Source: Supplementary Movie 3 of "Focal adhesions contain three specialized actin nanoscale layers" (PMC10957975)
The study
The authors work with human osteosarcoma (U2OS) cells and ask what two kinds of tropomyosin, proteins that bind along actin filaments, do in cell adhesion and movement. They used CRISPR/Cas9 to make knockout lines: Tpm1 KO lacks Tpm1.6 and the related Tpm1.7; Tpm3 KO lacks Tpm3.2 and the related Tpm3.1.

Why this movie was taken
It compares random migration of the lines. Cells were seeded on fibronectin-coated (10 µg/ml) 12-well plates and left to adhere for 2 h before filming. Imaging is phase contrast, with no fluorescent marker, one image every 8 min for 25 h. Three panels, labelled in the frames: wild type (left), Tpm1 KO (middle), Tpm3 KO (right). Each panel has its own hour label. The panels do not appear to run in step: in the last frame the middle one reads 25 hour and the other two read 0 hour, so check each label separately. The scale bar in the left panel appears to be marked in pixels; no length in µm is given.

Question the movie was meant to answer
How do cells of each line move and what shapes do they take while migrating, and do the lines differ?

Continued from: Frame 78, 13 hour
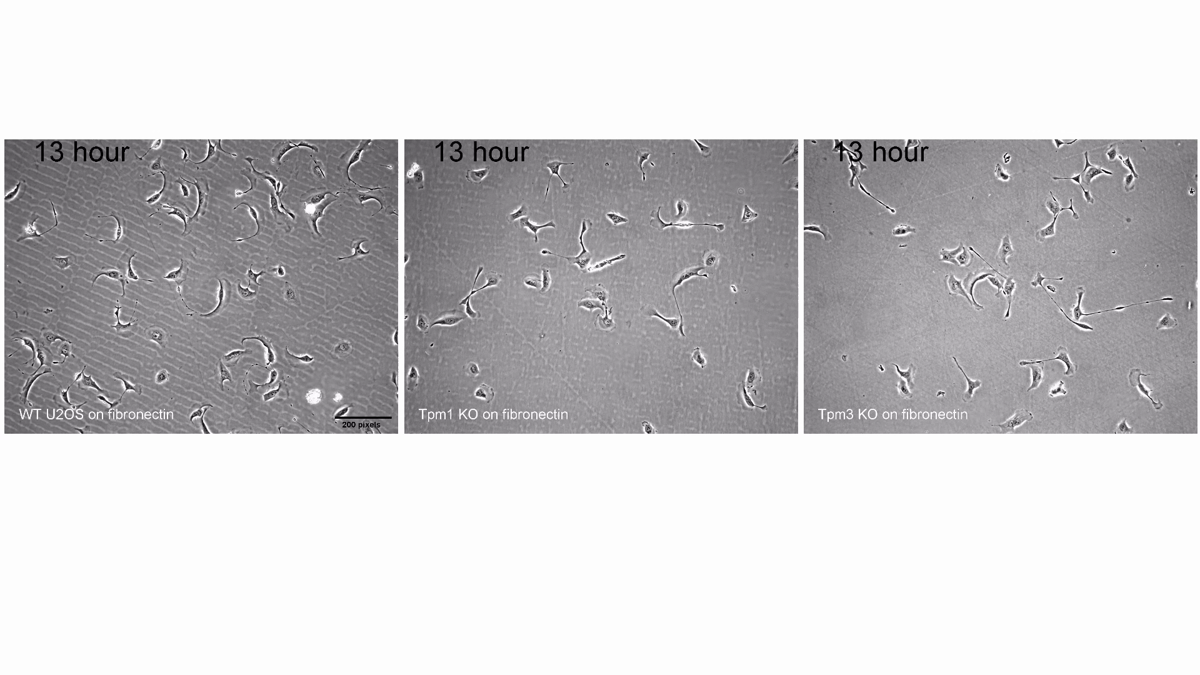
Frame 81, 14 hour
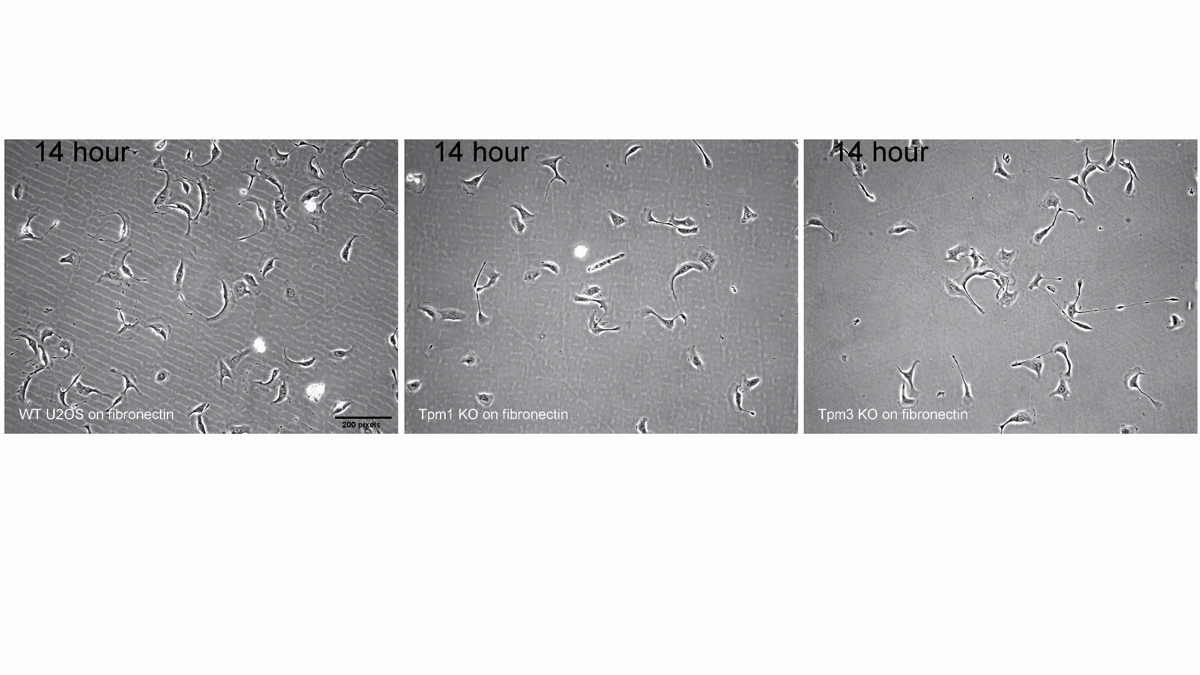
Adhesions now give way in all three lines, and some cells round up. In Tpm1 KO, the three-armed cell beside the debris rod, the former hook, draws in its arms and becomes a phase-bright ball, while a wild-type crescent in the lower group does the same. Both probably mark mitotic rounding, though detachment or death remains possible. Another Tpm1 KO cell has lost its long thin process and become compact, so tails can release without Tpm1.6/1.7.

In Tpm3 KO, a cell near the top steadily reels its bulbous foot toward its body, and a tailed cell in the central cluster becomes broad, apparently replacing tail with protrusion. By contrast, a lower-right cell gathers its body at one end while its far foot stays put, leaving a thin tail, as expected if that rear adhesion holds.

The long thread's far end keeps moving outward while its body shifts the other way, so that end is probably motile, perhaps a competing protrusion or an attached cell fragment.

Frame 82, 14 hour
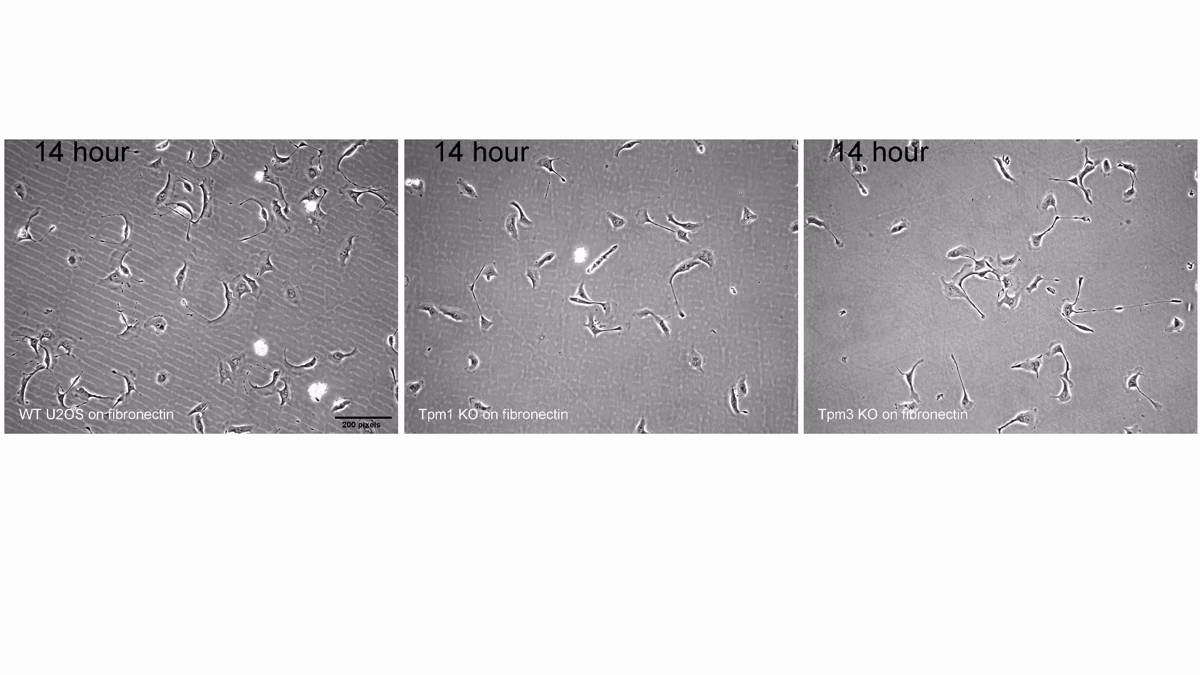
Adhesions at one end of a cell continue to outlast those at the other within this hour, most clearly in Tpm3 KO. The lower tailed cell and its lower-right neighbour keep their far feet nearly fixed, probably by rear adhesions. The branched cell moves its body away from its upper neighbour, drawing one arm into a straight, beaded thread, as expected when membrane tension squeezes a thinning process into beads. The long thread also gains beads; its main swelling hardly moves as the body broadens on the other side. Release happens too: one cell near the top loses its thin process and becomes a spindle, and another draws in to a compact oval.

In Tpm1 KO, the formerly two-armed cell keeps its long tail, which straightens as its tip comes free of a neighbour's foot, and a three-cornered cell narrows to a spindle, so elongation is again not confined to Tpm3 KO.

A small phase-bright ball becomes prominent in the wild-type upper group, near where a crescent's tail already had a bright tip, so it may be a detaching end rather than a mitotic cell. The balls seen earlier persist without visible division, so mitosis remains unproven.

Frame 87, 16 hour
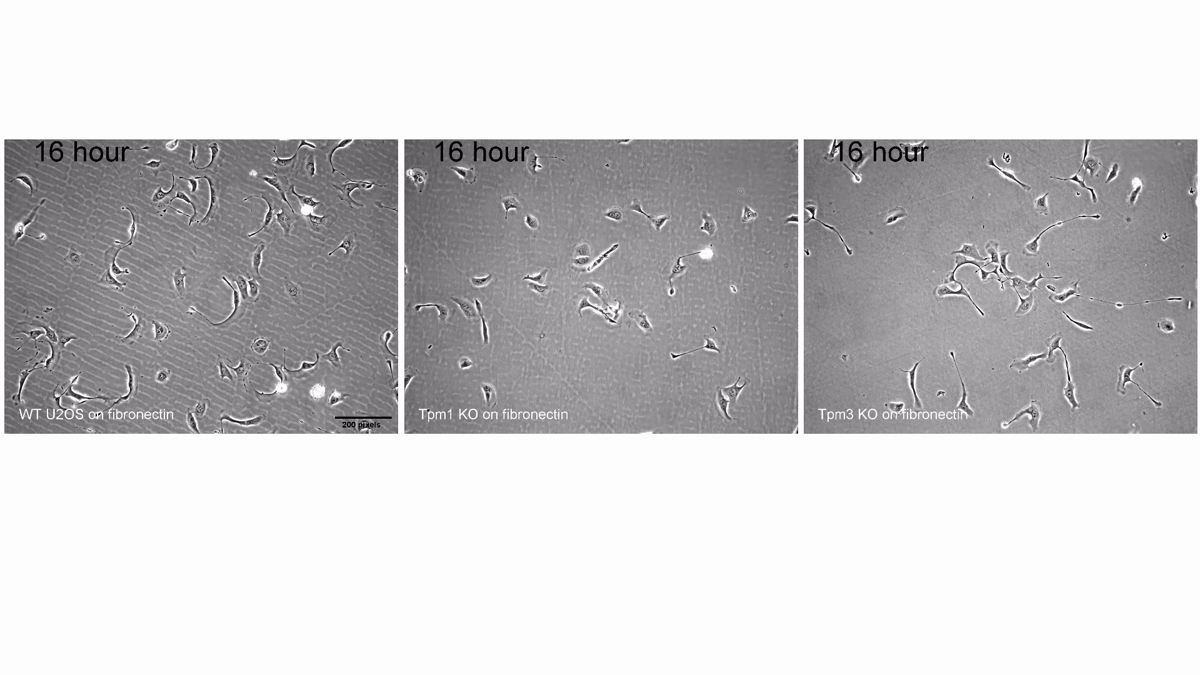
Two of the rounded cells divide, which settles the mitotic reading for them. In wild type, the isolated ball splits across a sharp cleft at 15 hours, about an hour and a half after rounding, and its two daughters then flatten pressed together as one small disc. In Tpm1 KO, the ball beside the debris rod becomes two cells sharing one outline late in the 15th hour, and they spread side by side. Respreading means new integrin adhesions, and cytokinesis evidently does not need Tpm1.6/1.7. Other wild-type balls persist, and new ones appear in all three lines; the Tpm1 KO one remains linked by a thin process to the tailed cell beside it, whose tail has shortened.

In Tpm3 KO, the long-thread cell reels in its upper arm and elongates. The spindle below it, which had been the far end of another cell's long tail, is left alone once its connecting thread disappears by 15 hours, so that tail probably broke instead of releasing. The beaded thread hardly moves, probably held by adhesions along it. Another cell's kinked tail is pulled into a smooth arc, its far foot still anchored. A Tpm1 KO cell meanwhile draws out a new long process.

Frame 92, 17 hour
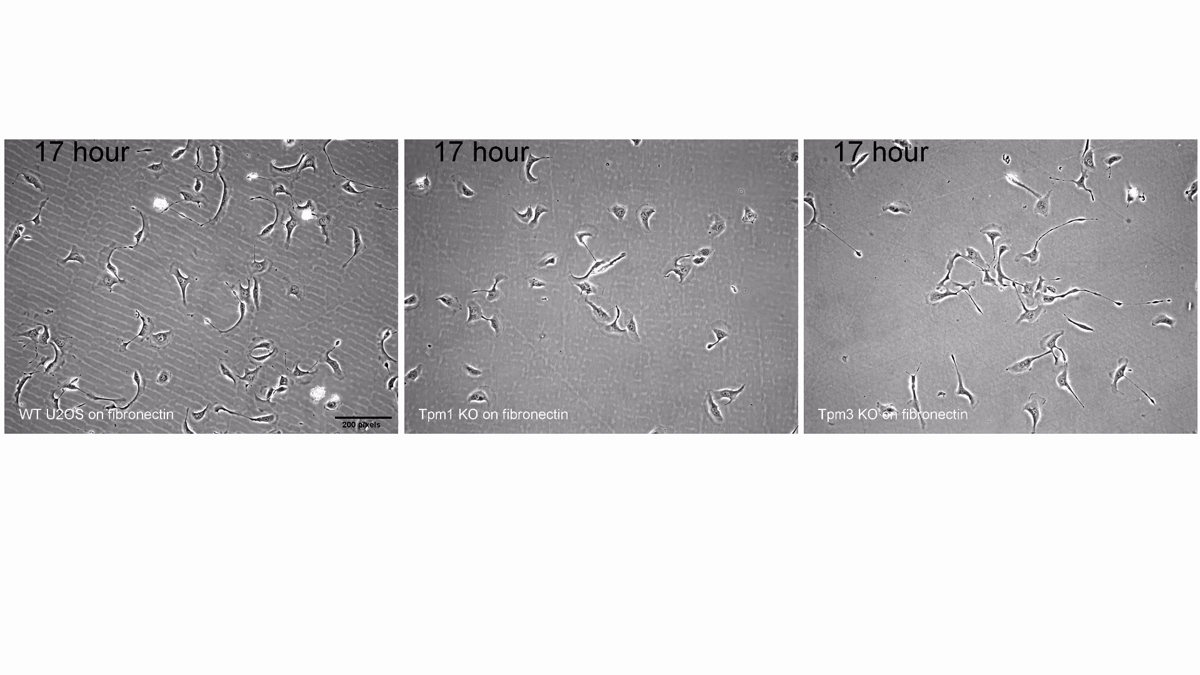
The products of mitosis now separate and new divisions finish. In wild type, the daughters that lay together as a disc near the lower group part into two crescents facing each other across a straight cleft, and the bright ball on a nearby crescent gives way to small, phase-dark cells, probably daughters. The second Tpm1 KO ball stays bright until late in the interval, then is replaced by two compact bodies beside its neighbour, so cytokinesis again completes without Tpm1.6/1.7. A spread wild-type cell in the upper group rounds up, still linked by a thin process. Older wild-type balls persist unchanged, more consistent with arrested or dying cells.

In Tpm1 KO, the newly drawn process shortens sharply. In Tpm3 KO, a cell near the left edge thins its tail because the far foot spreads and advances slightly while the body holds its place, so that foot is protruding, not merely anchored. A cluster cell draws out a long process. Yet another, near the lower edge, loses its bright-tipped arm and becomes a compact fan, so release continues there too.

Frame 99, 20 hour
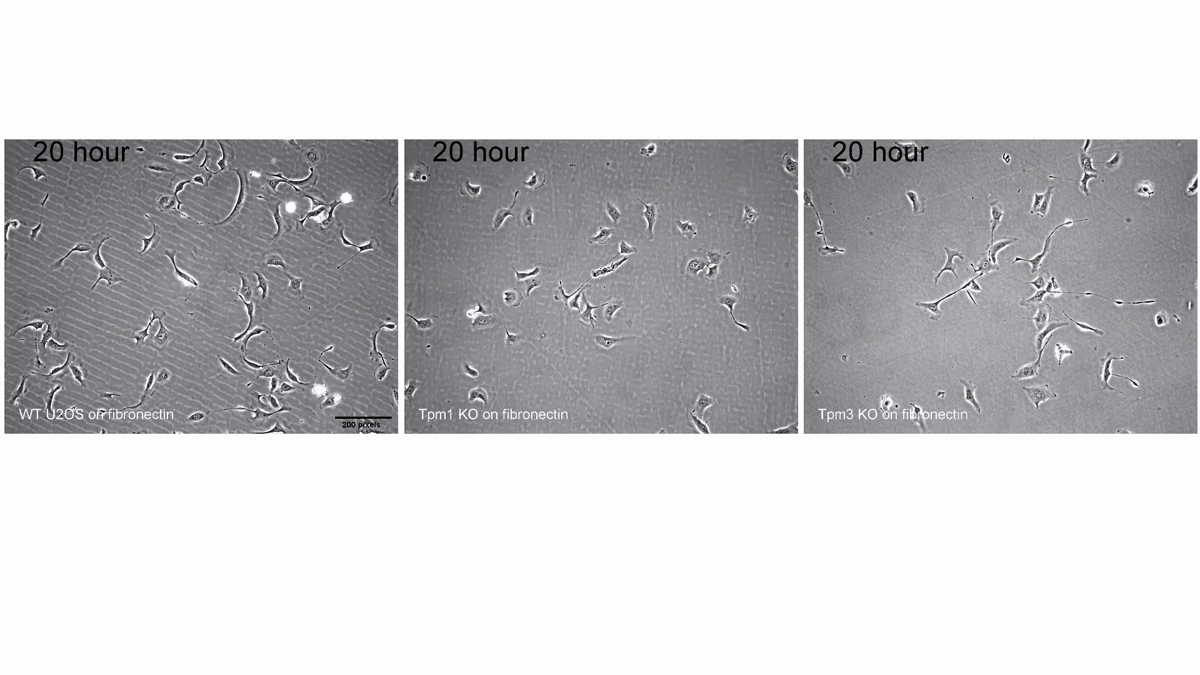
Cells of all three lines keep crawling, and several long Tpm3 KO tails now give way. Near the lower edge, one Tpm3 KO cell withdraws its straight tail during the 18th hour and becomes compact; its lower-right neighbour pulls in its far foot, leaving a shorter, hooked tail. Near the left edge, a lamella spreads along the tail toward the far foot, which is drawn in and merges with it, while a thin beaded thread is left stretched on the other side. These feet therefore release late rather than never. The long-thread cell's far end is also being drawn slowly inward, although the thread still spans the gap, and a cluster cell stretches a long, straight process as its broad end moves away.

In wild type, a large crescent advances convex side first, while a long arc near the lower edge still holds at 20 hours, so long-held processes are not confined to the knockouts. The rounded upper-group cell loses its brightness during the 18th hour, probably respreading after mitosis, and two new balls appear by 20 hour. The ball that rounded on a crescent at 8 hours finally dims and begins to flatten, so that cell was probably alive.

Many Tpm1 KO cells are compact and have changed places, though one draws out a new tail and another rounds up. Relative speeds still need tracking.

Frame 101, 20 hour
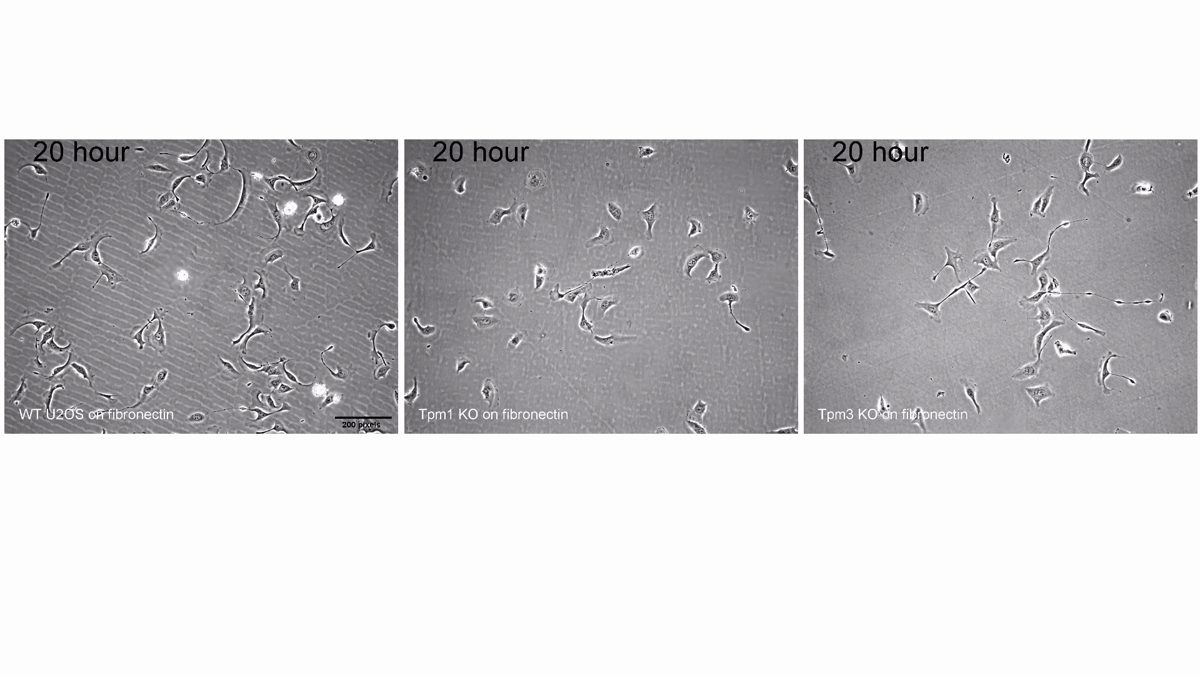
Rounding and tail retention continue side by side. In wild type, an isolated spindle pulls in both narrow ends and becomes a phase-bright ball almost in place, probably mitotic rounding: focal adhesions disassemble while cortical tension rises. No division is visible yet, so detachment or death remains possible. The ball that had stayed bright since 8 hours now gives way to a compact phase-dark cell, apparently respreading after about eleven hours, so prolonged rounding need not mean death. In Tpm1 KO, the bright ball beside its neighbour is gone, and two flattened cells now lie there; probably it has respread, although daughters cannot be identified.

Wild-type cells also make persistent tails. One near the left edge trails a long, thin process, and the large crescent stays nearly still with its beaded thread attached, pausing after its earlier advance. In Tpm1 KO, an upper cell loses its long tail and becomes compact, while the cell on the right keeps its own.

In Tpm3 KO, the long straight process, the hooked tail and the beaded thread all largely persist, fitting slow rear release. But long tails now occur in every line, so any difference must lie in their frequency or lifetime, which needs counting.

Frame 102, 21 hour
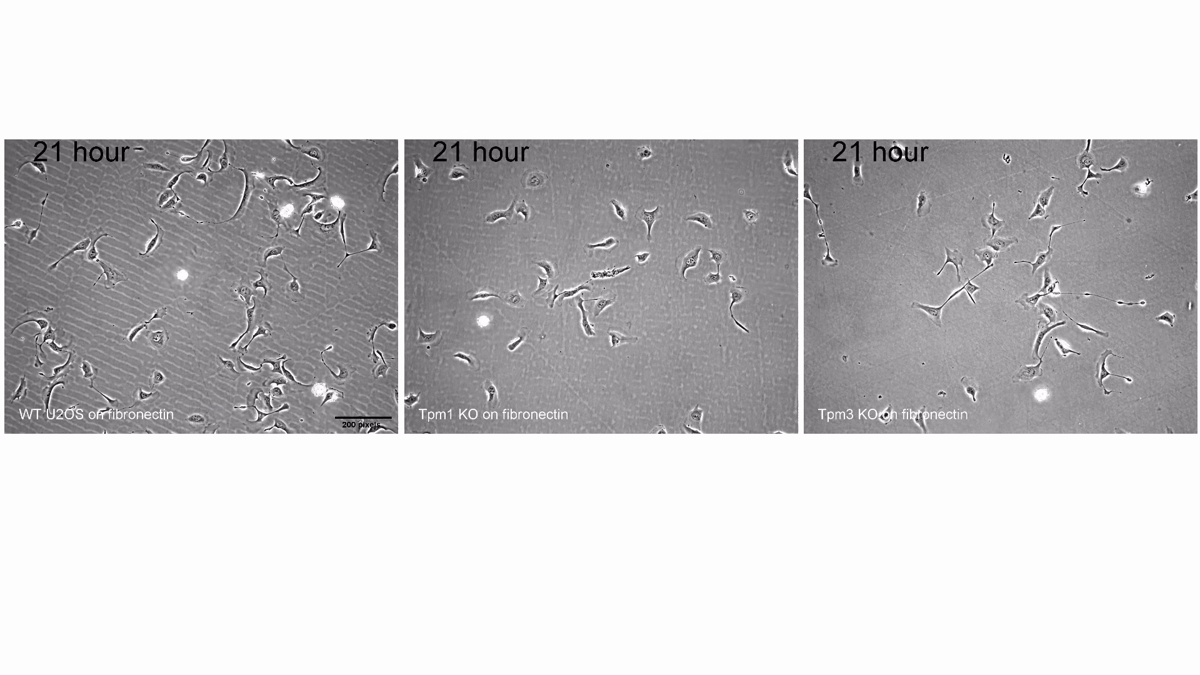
Spread cells in both knockouts dismantle their attachments and round up. In Tpm3 KO, the four-cornered cell near the lower edge becomes a phase-bright ball almost in place, as does a flattened Tpm1 KO cell on the left. Both fit mitotic entry, when focal adhesions disassemble and cortical tension rises, but neither has divided yet, so detachment or death remains possible. The isolated wild-type ball has neither divided nor respread.

Rear release in Tpm3 KO remains uneven. A lower cell shortens its tail behind a broad front, and the cell with the curved upper arm draws its swelling toward the body while a thin thread stays out at the old tip. That looks like contraction drawing cytoplasm back before the last contacts fail. The long straight process, beaded thread and bulb-ended tail persist, probably still anchored.

Touching cells also part: two Tpm3 KO cells lying side by side slide lengthwise, and a wild-type cluster resolves into a spindle and a compact cell. In Tpm1 KO, a lower arc contracts into a compact fan.

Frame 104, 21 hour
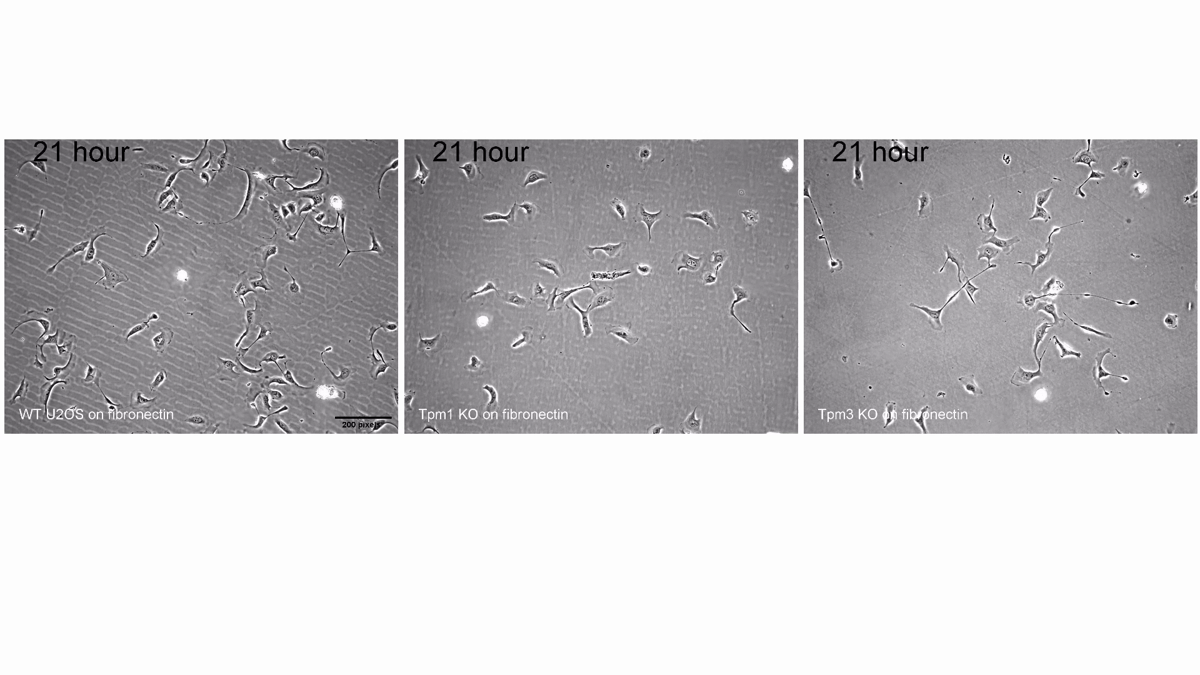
Rounded cells now take different paths. In wild type, one of the phase-bright balls in the upper group is replaced by two small, phase-dark cells lying side by side, probably daughters respreading after mitosis. The isolated wild-type ball and the balls in Tpm1 and Tpm3 KO have not divided or flattened. In the central Tpm3 KO cluster, a flattened cell becomes a bright, lumpy mass, probably blebbing as cortical tension rises; that fits either division or death.

Beside it, the Tpm3 KO cell with the beaded thread rounds its body without letting go: the main bead barely moves while only the far tip draws in slightly. Likewise, the left-edge cell compacts and moves on, still trailing its long tail. The straight process and bulb-ended tail also hold, as expected for slow rear release. But a cell near the top loses its tail and becomes compact, so these cells can still release.

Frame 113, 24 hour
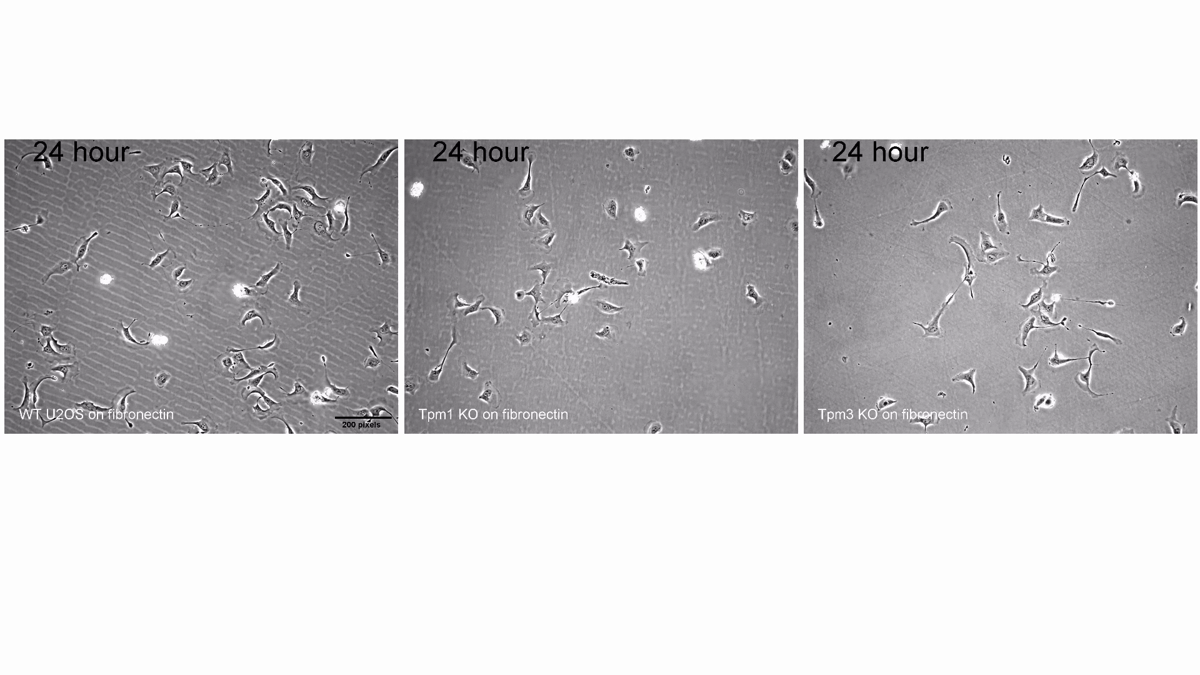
Mitosis now dominates, with several rounded cells completing the cycle from detachment to respreading. In Tpm1 KO, the left-hand ball stays bright through early in the 22nd hour, turns granular, and by 23 hour is a pair of flattened cells; an upper cell rounds and gives two adjacent cells within about an hour. Cells lacking Tpm1.6/1.7 can therefore finish division and rebuild adhesions. The isolated wild-type ball, which I had left open to death, also dims by 23 hour and gives way to two small neighbouring cells, so it too probably divided. New balls appear in both lines, while older wild-type ones persist. The lower Tpm3 KO ball becomes two-lobed by 23 hour and, as it dims, shows two cell bodies inside one bright halo, so it too has divided.

Tpm1 KO cells also briefly join end to end in a long chain, which then breaks up. The right-hand tail shortens steadily until the cell is compact by 23 hour, but a lower-left cell draws out a new one. In Tpm3 KO, the beaded thread has shortened, probably as some of its anchors yielded.

